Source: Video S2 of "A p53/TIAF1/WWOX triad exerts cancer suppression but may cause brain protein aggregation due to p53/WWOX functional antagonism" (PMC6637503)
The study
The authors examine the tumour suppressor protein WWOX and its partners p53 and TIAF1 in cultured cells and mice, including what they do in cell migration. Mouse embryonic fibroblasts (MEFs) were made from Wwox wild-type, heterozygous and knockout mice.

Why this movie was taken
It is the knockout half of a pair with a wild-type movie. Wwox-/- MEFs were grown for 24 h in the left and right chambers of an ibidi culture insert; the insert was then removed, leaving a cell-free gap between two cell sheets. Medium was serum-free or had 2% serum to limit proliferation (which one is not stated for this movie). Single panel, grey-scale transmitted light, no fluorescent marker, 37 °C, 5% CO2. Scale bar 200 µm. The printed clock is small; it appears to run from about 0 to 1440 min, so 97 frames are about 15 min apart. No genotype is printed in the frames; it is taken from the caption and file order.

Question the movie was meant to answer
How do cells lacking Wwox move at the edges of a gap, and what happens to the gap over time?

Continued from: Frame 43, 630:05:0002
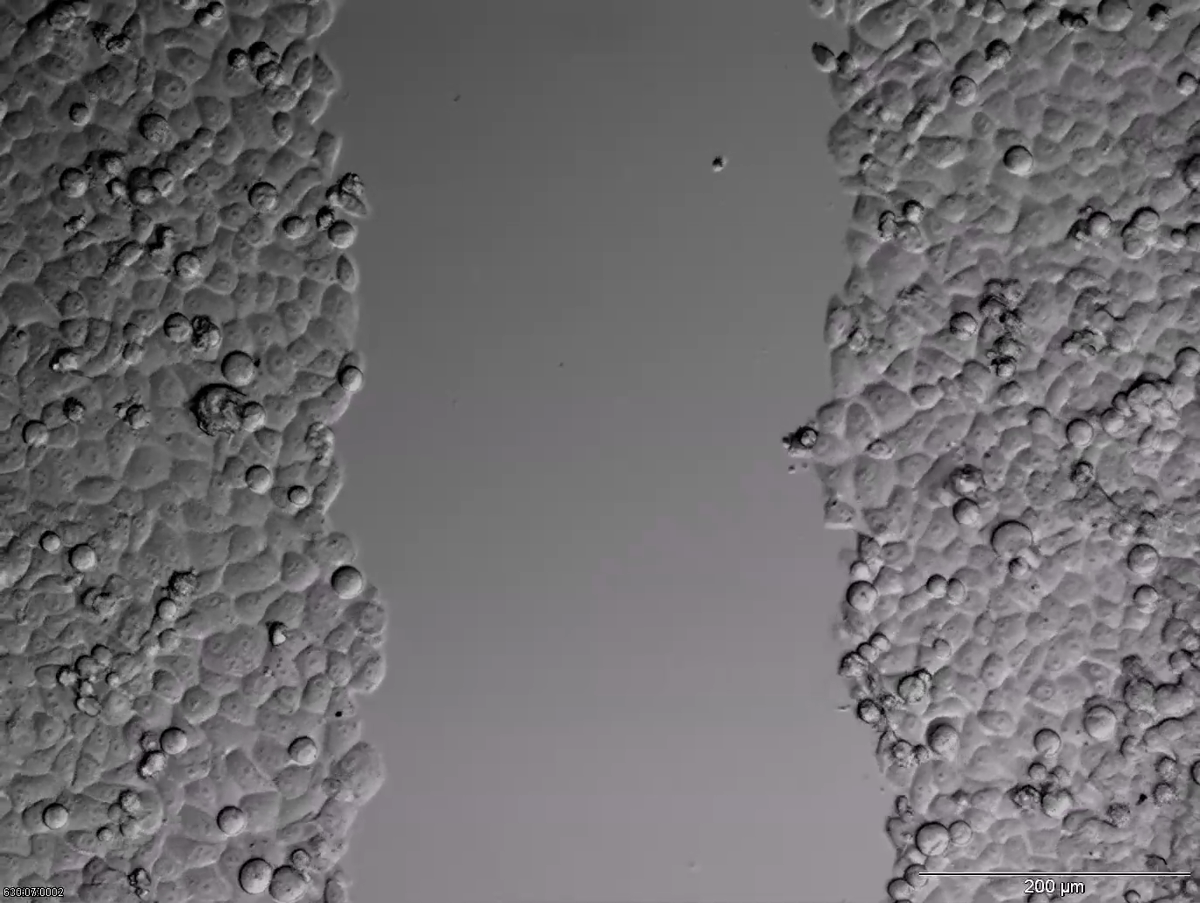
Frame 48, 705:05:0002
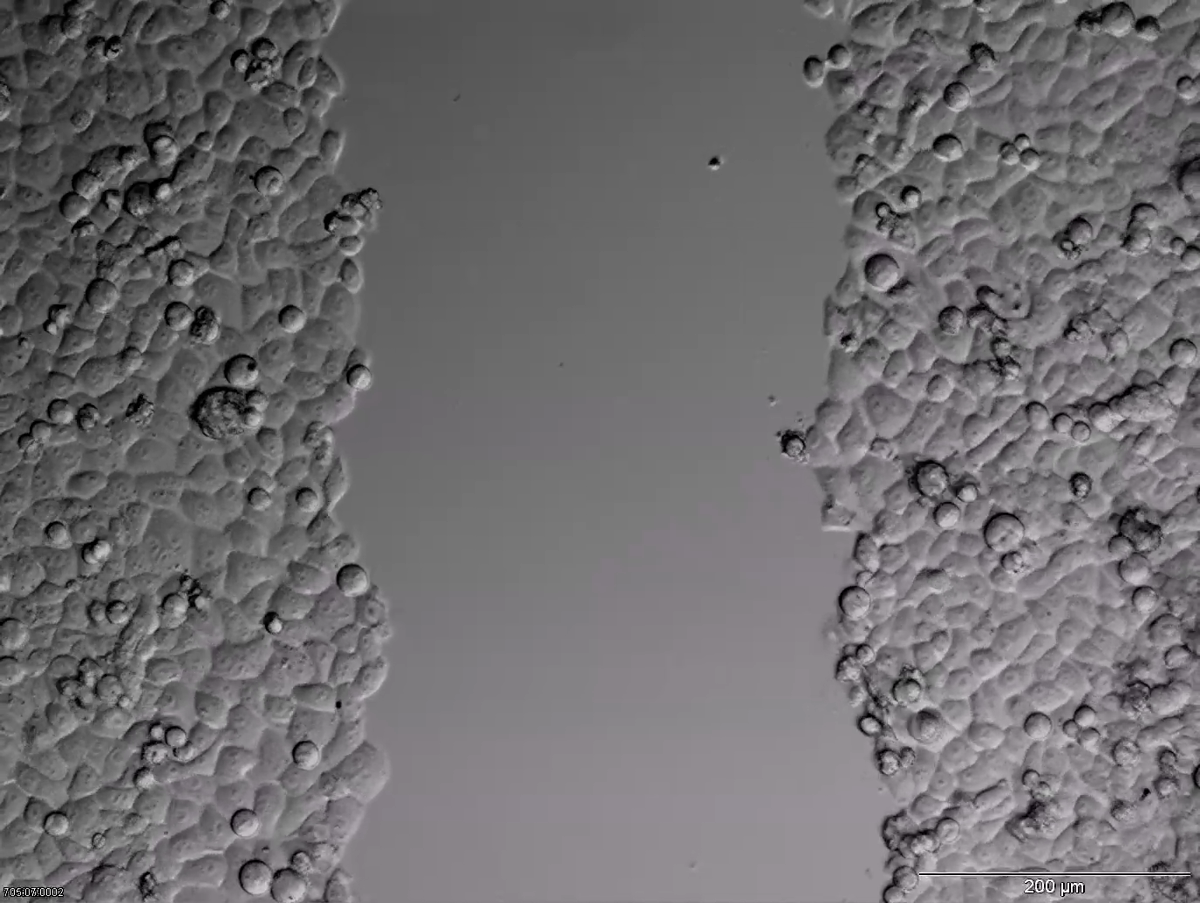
The Wwox knockout sheets keep replacing and losing cells, and each front gains only about 3–4 µm in 75 minutes. High on the ragged front, a round edge cell cleaves in two as the interval opens. The daughter on the gap side comes to lie 15–20 µm beyond where the mother stood, joined to its sister by a thin bridge. Division at the edge can therefore place a cell in free space, though both daughters are still round and not crawling.

The two daughters behind the ragged front flatten back into the sheet within about 45 minutes, so that division did yield adherent cells. Deeper in, a large round cell gives way to a smaller, close pair, probably another division, although a third rounded body soon sits beside them.

Death runs in parallel and follows a sequence. The blebbed body near the front throws out a wide cluster of blebs, then within about 30 minutes becomes a swollen, granular sphere. A second cell deeper in blebs and compacts into a dark mass at a similar pace. Violent contraction followed by swelling fits apoptosis passing into secondary necrosis. The smooth dome persists without bursting, so its membrane probably still holds.

Elsewhere on the ragged front, a flat cell rounds up abruptly, and its fate is open. The left-edge cell that rounded earlier stays round and is carried slightly outward with its neighbours.

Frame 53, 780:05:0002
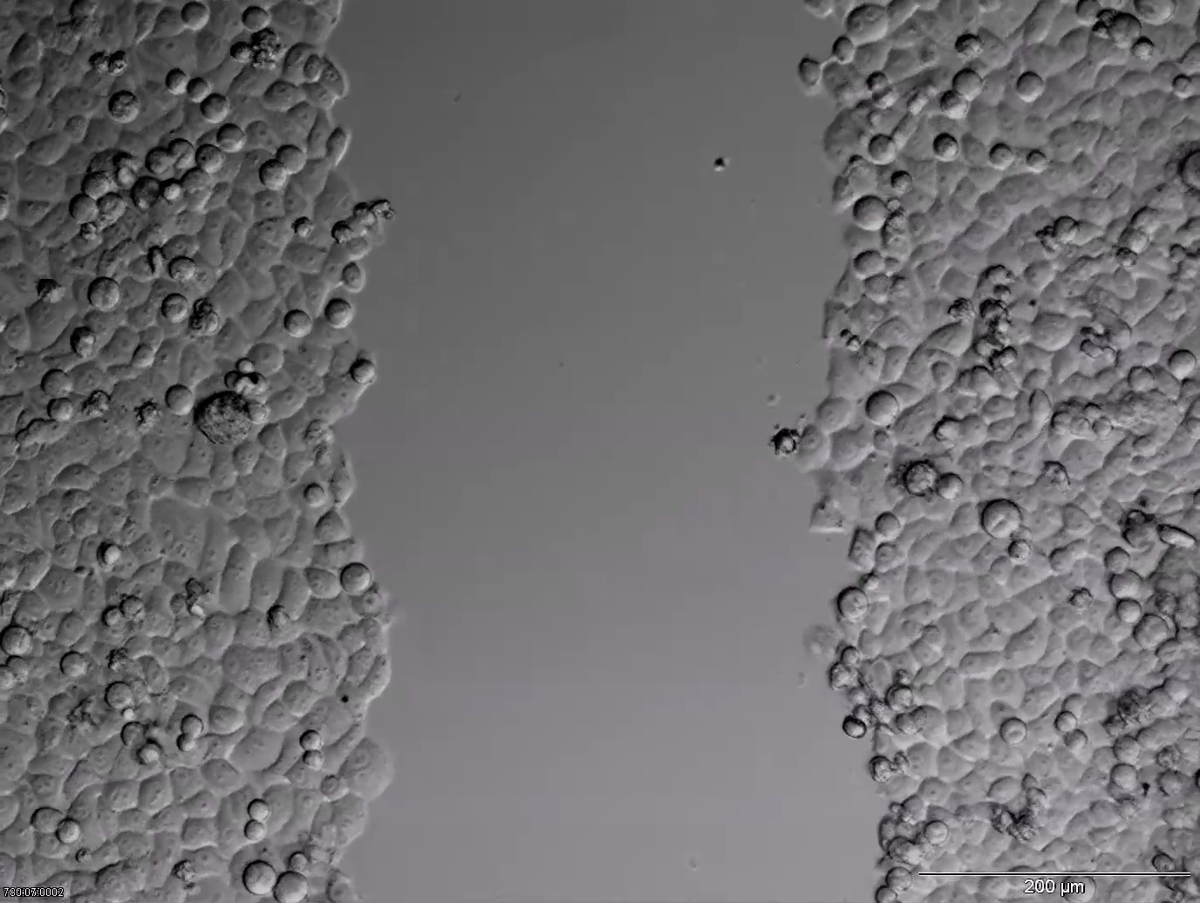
The knockout cells are putting more visible activity into division than into closing the gap. In the lower left sheet, two single round cells each give way to a close, equal-sized pair, and the flat cell that rounded high on the ragged front probably divides too. Round cells also multiply in the upper part of both sheets; some may be mitotic, others losing adhesion, so this is not a clean count of proliferation.

Behind the ragged front, a broad flat cell bulges, becomes a smooth sphere within about 30 minutes and has not yet divided, which fits mitotic entry. The nearby dome now shows a bar across its centre resembling a metaphase plate, so my earlier reading of failed volume control in a dying cell looks doubtful: it may be a large cell delayed in mitosis, though without a DNA marker this is a guess.

Below the dead leader, a flat front cell extends about 4 µm, and the ragged front as a whole also gains about 4 µm, slightly more than the left front's 3 µm. The left front stays joined.

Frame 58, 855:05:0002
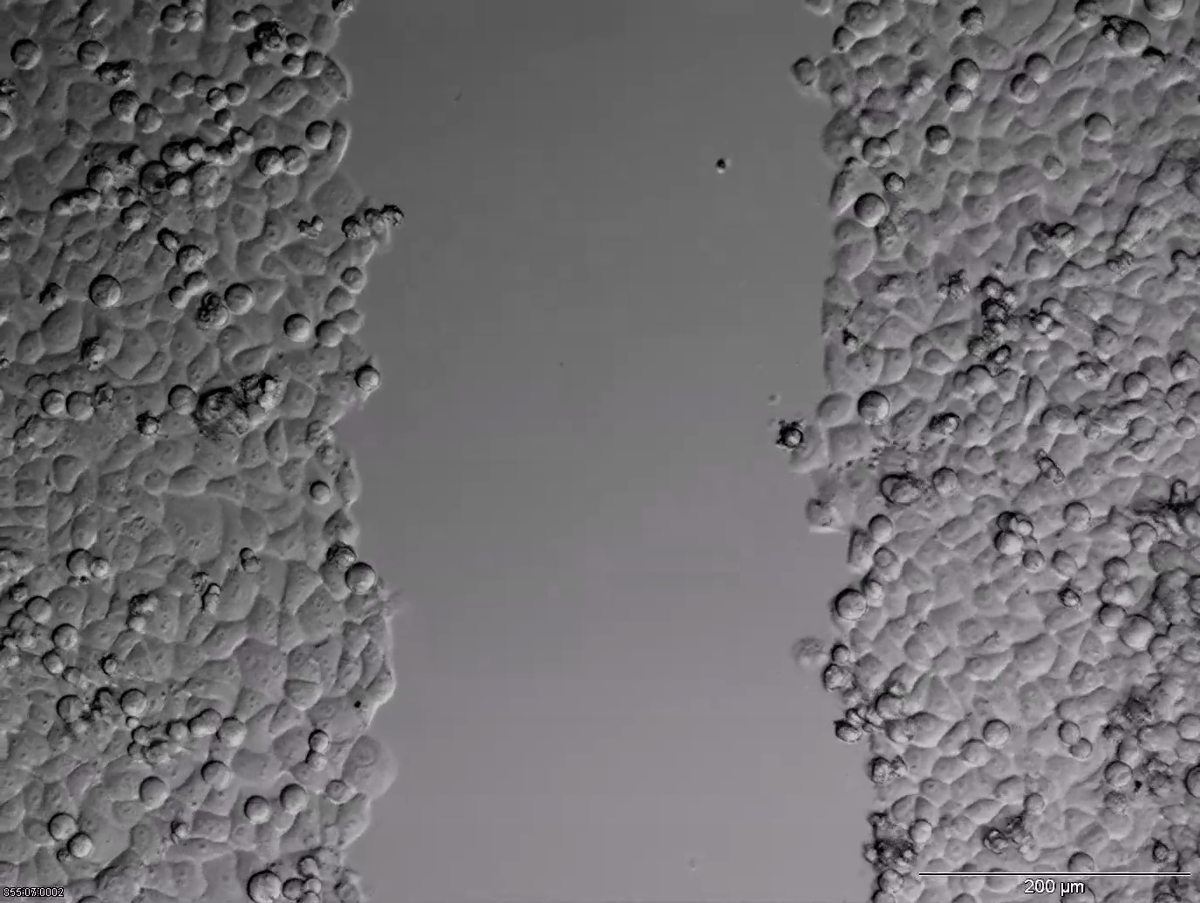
The knockout sheets still turn over faster than they close the gap, and some of the divisions now look faulty. The large dome with the plate-like bar holds its shape for about 30 minutes more, then splits within roughly 15 into three or four rounded lobes that stay clustered and do not respread. This supports a cell long delayed in mitosis rather than a swelling dying one. Multipolar cleavage of an oversized, perhaps polyploid cell would fit, but so would violent blebbing and death on leaving mitosis, and only a DNA marker could decide.

Nearer the ragged front, the swollen granular body scatters small particles and collapses into an irregular remnant, as expected if its membrane fails in secondary necrosis. Deeper in, a flat cell rounds up within about 15 minutes, stays spherical for about 45, then gives way to a small lumpy cluster, either division or blebbing.

Both fronts gain 3–4 µm on average and the left one stays joined, so the ragged side is not lagging at this stage.

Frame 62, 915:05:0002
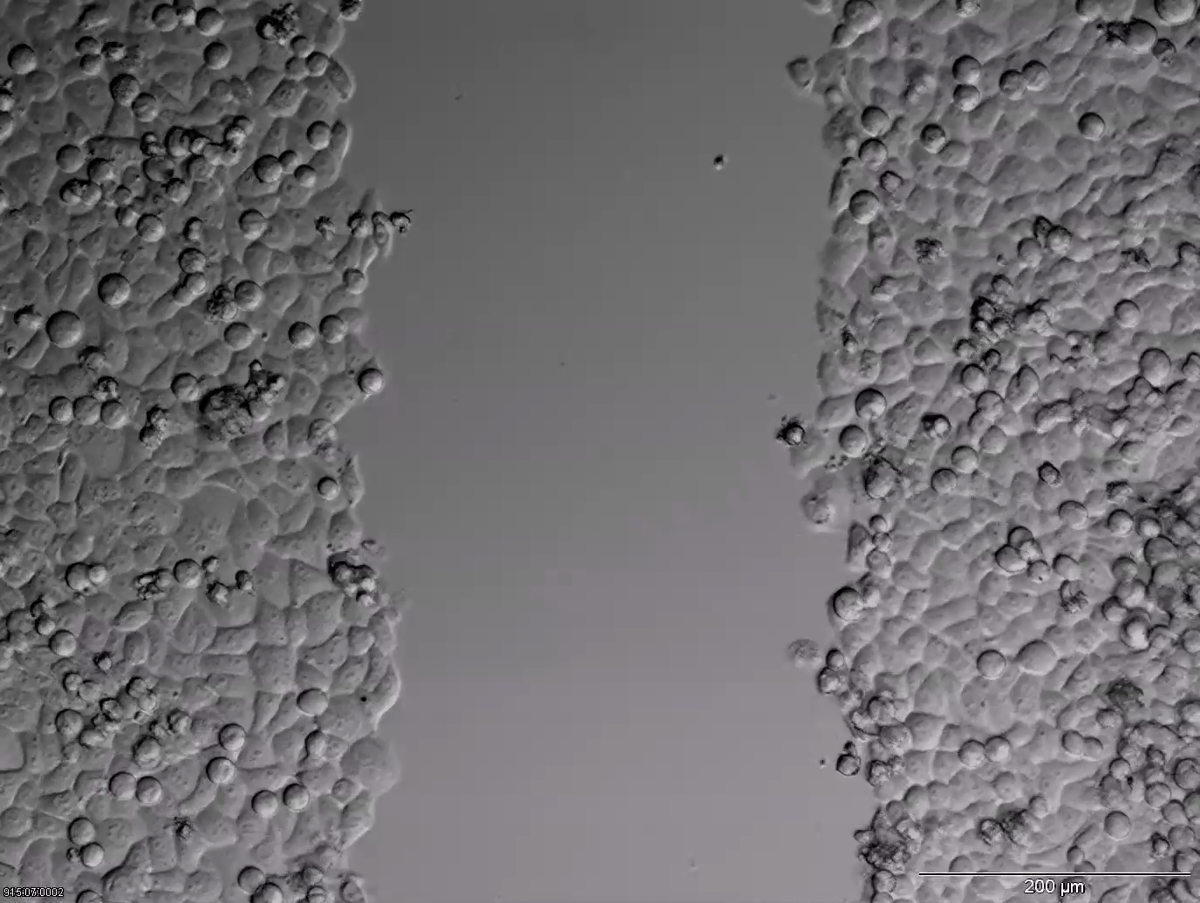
The knockout cells keep rounding, dividing and dying close to both fronts, which ties up many of the cells best placed to migrate. A flat cell just behind the dead leader rounds up within about 15 minutes and stays spherical for the next 30. Further down, a round cell at the ragged edge gives way to a small, close pair, probably a division. Deeper in, two more flat cells become smooth spheres late in the hour, consistent with mitotic entry.

Not every rounded edge cell is lost. High on the ragged front, the outward daughter of the earlier edge division flattens and becomes the foremost cell of that stretch, beside its neighbours. Division there ends in regained grip and net advance.

Death also reaches the left front, where round edge cells turn into a dark, blebbed cluster, while neighbouring cells stay joined. Behind the ragged front, an already damaged body balloons smoothly, then crumples into a granular remnant within about 15 minutes, probably as its membrane fails. The lobes from the delayed dome remain clustered and rounded, so normal mitotic exit looks less likely.

Both fronts gain about 3 µm on average, slightly more beneath an upper cluster on the left.

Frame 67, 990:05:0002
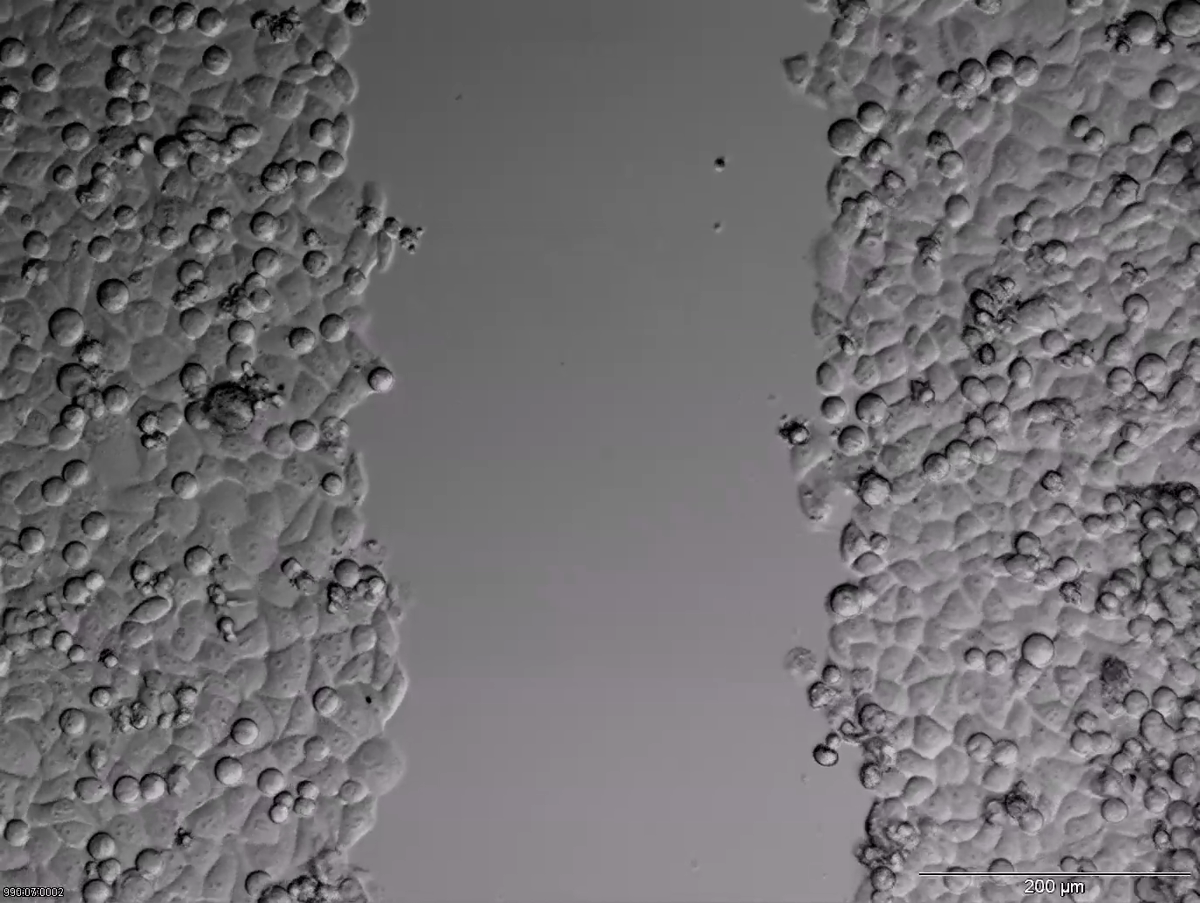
The knockout cells keep cycling and dying while the gap stays open, and round cells gather at the ragged front, where they cannot generate lamellipodial traction. Deeper in that sheet, one of two neighbouring spheres gives way within about 30 minutes to an equal-sized pair, which supports my earlier mitotic reading. The domed cell beside it rounds fully within 15 minutes and stays undivided for about another hour. Longer than usual mitosis is possible, but cell death remains open. The two daughters have not yet respread.

Lower on the ragged front, a small round cell shifts about 15 µm outward, briefly trailing a thin strand to the sheet. With no leading lamellipodium, it is probably losing adhesion and swinging on a tether rather than migrating. Just above it, a thin granular disc now lies 10–20 µm beyond the flat cells. It is the only body clearly ahead of this stretch, but it shows no leading rim, so it is more likely a cell remnant than an invading cell. By contrast, the flat cells beside the dead leader keep their spread margins, so these still adhere.

The left and ragged fronts each gain about 4 µm. One round left-edge cell is carried outward by about 7 µm with a tapering cell behind it, so attachment between them probably holds.

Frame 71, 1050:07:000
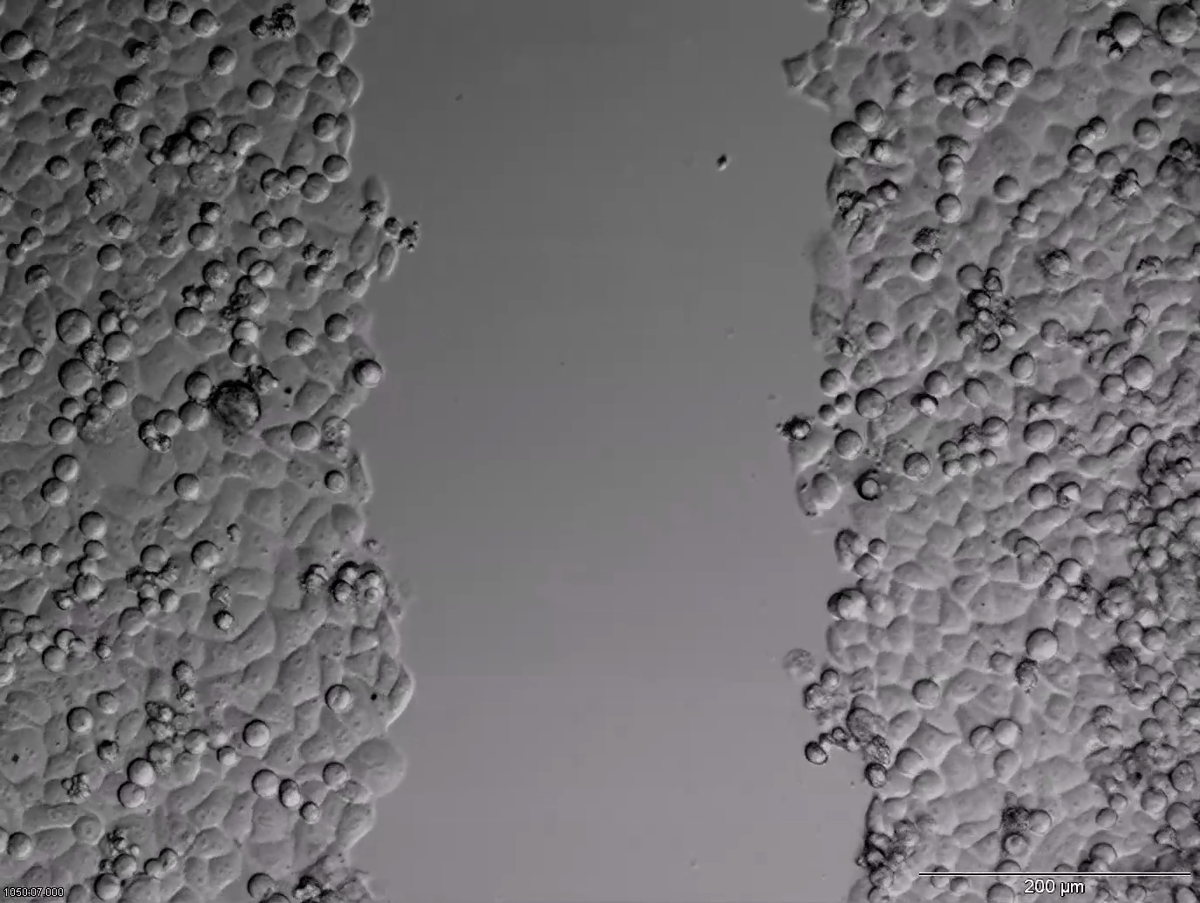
The knockout cells keep dividing and dying at the ragged front, and that front does not advance. In a row of three spheres just behind it, two give way within about 30 minutes to four smaller cells, probably two divisions. Deeper in, a flat cell rounds up over 15–30 minutes, consistent with mitotic entry, while the large sphere stays undivided. Beside it, one of a pair of round cells flattens as another neighbour turns into a blebbed body.

At the edge, a blebbed round cell distorts, then shrinks into a small refractile sphere within about 45 minutes, probably dying and detaching. The flat front cell beside it bulges in the last 15 minutes, so its grip may be weakening; mitosis and death both remain possible.

At the left front, the round edge cell recoils about 10 µm. Its earlier outward movement was therefore not lasting migration; tension through the tapering cell probably pulled it back. The neighbouring sheet gains 5 µm or less.

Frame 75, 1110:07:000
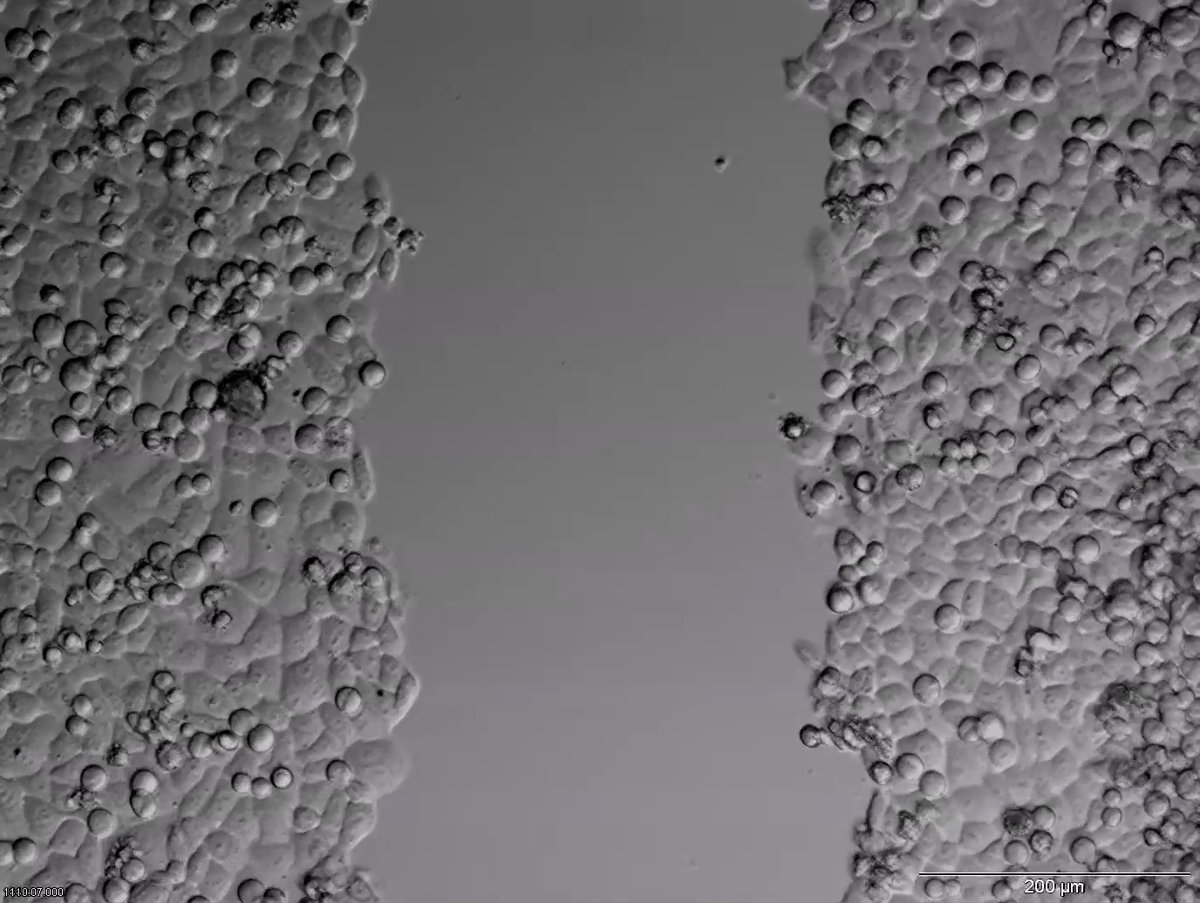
The knockout cells near the ragged front keep giving up adhesion, so fewer of them can migrate, and after about 18 hours the gap is still roughly 300 µm wide. The flat front cell that bulged now rounds within about 30 minutes and stays spherical and undivided, leaving a thin flat remnant on its outer side. It has therefore lost its broad grip, through either mitotic entry or failing adhesion. Deeper in, another flat cell rounds within 30 minutes and remains smooth, more clearly resembling mitosis.

The large sphere that had stayed undivided crumples into a curved, irregular body within the last 15 minutes. That fits death after prolonged rounding, perhaps a failed mitosis, rather than a normal division.

Lower on this front, the small round cell shifts about 12 µm mainly along the edge while a granular body beside it thins and collapses; this supports passive movement of weakly attached cells. The granular disc ahead of them turns from a round face to a narrow sliver within about 30 minutes, as a loosely tethered remnant would, which argues against an adherent cell crawling alone. The left front stays joined and gains about 2 µm; the ragged front does not measurably advance.

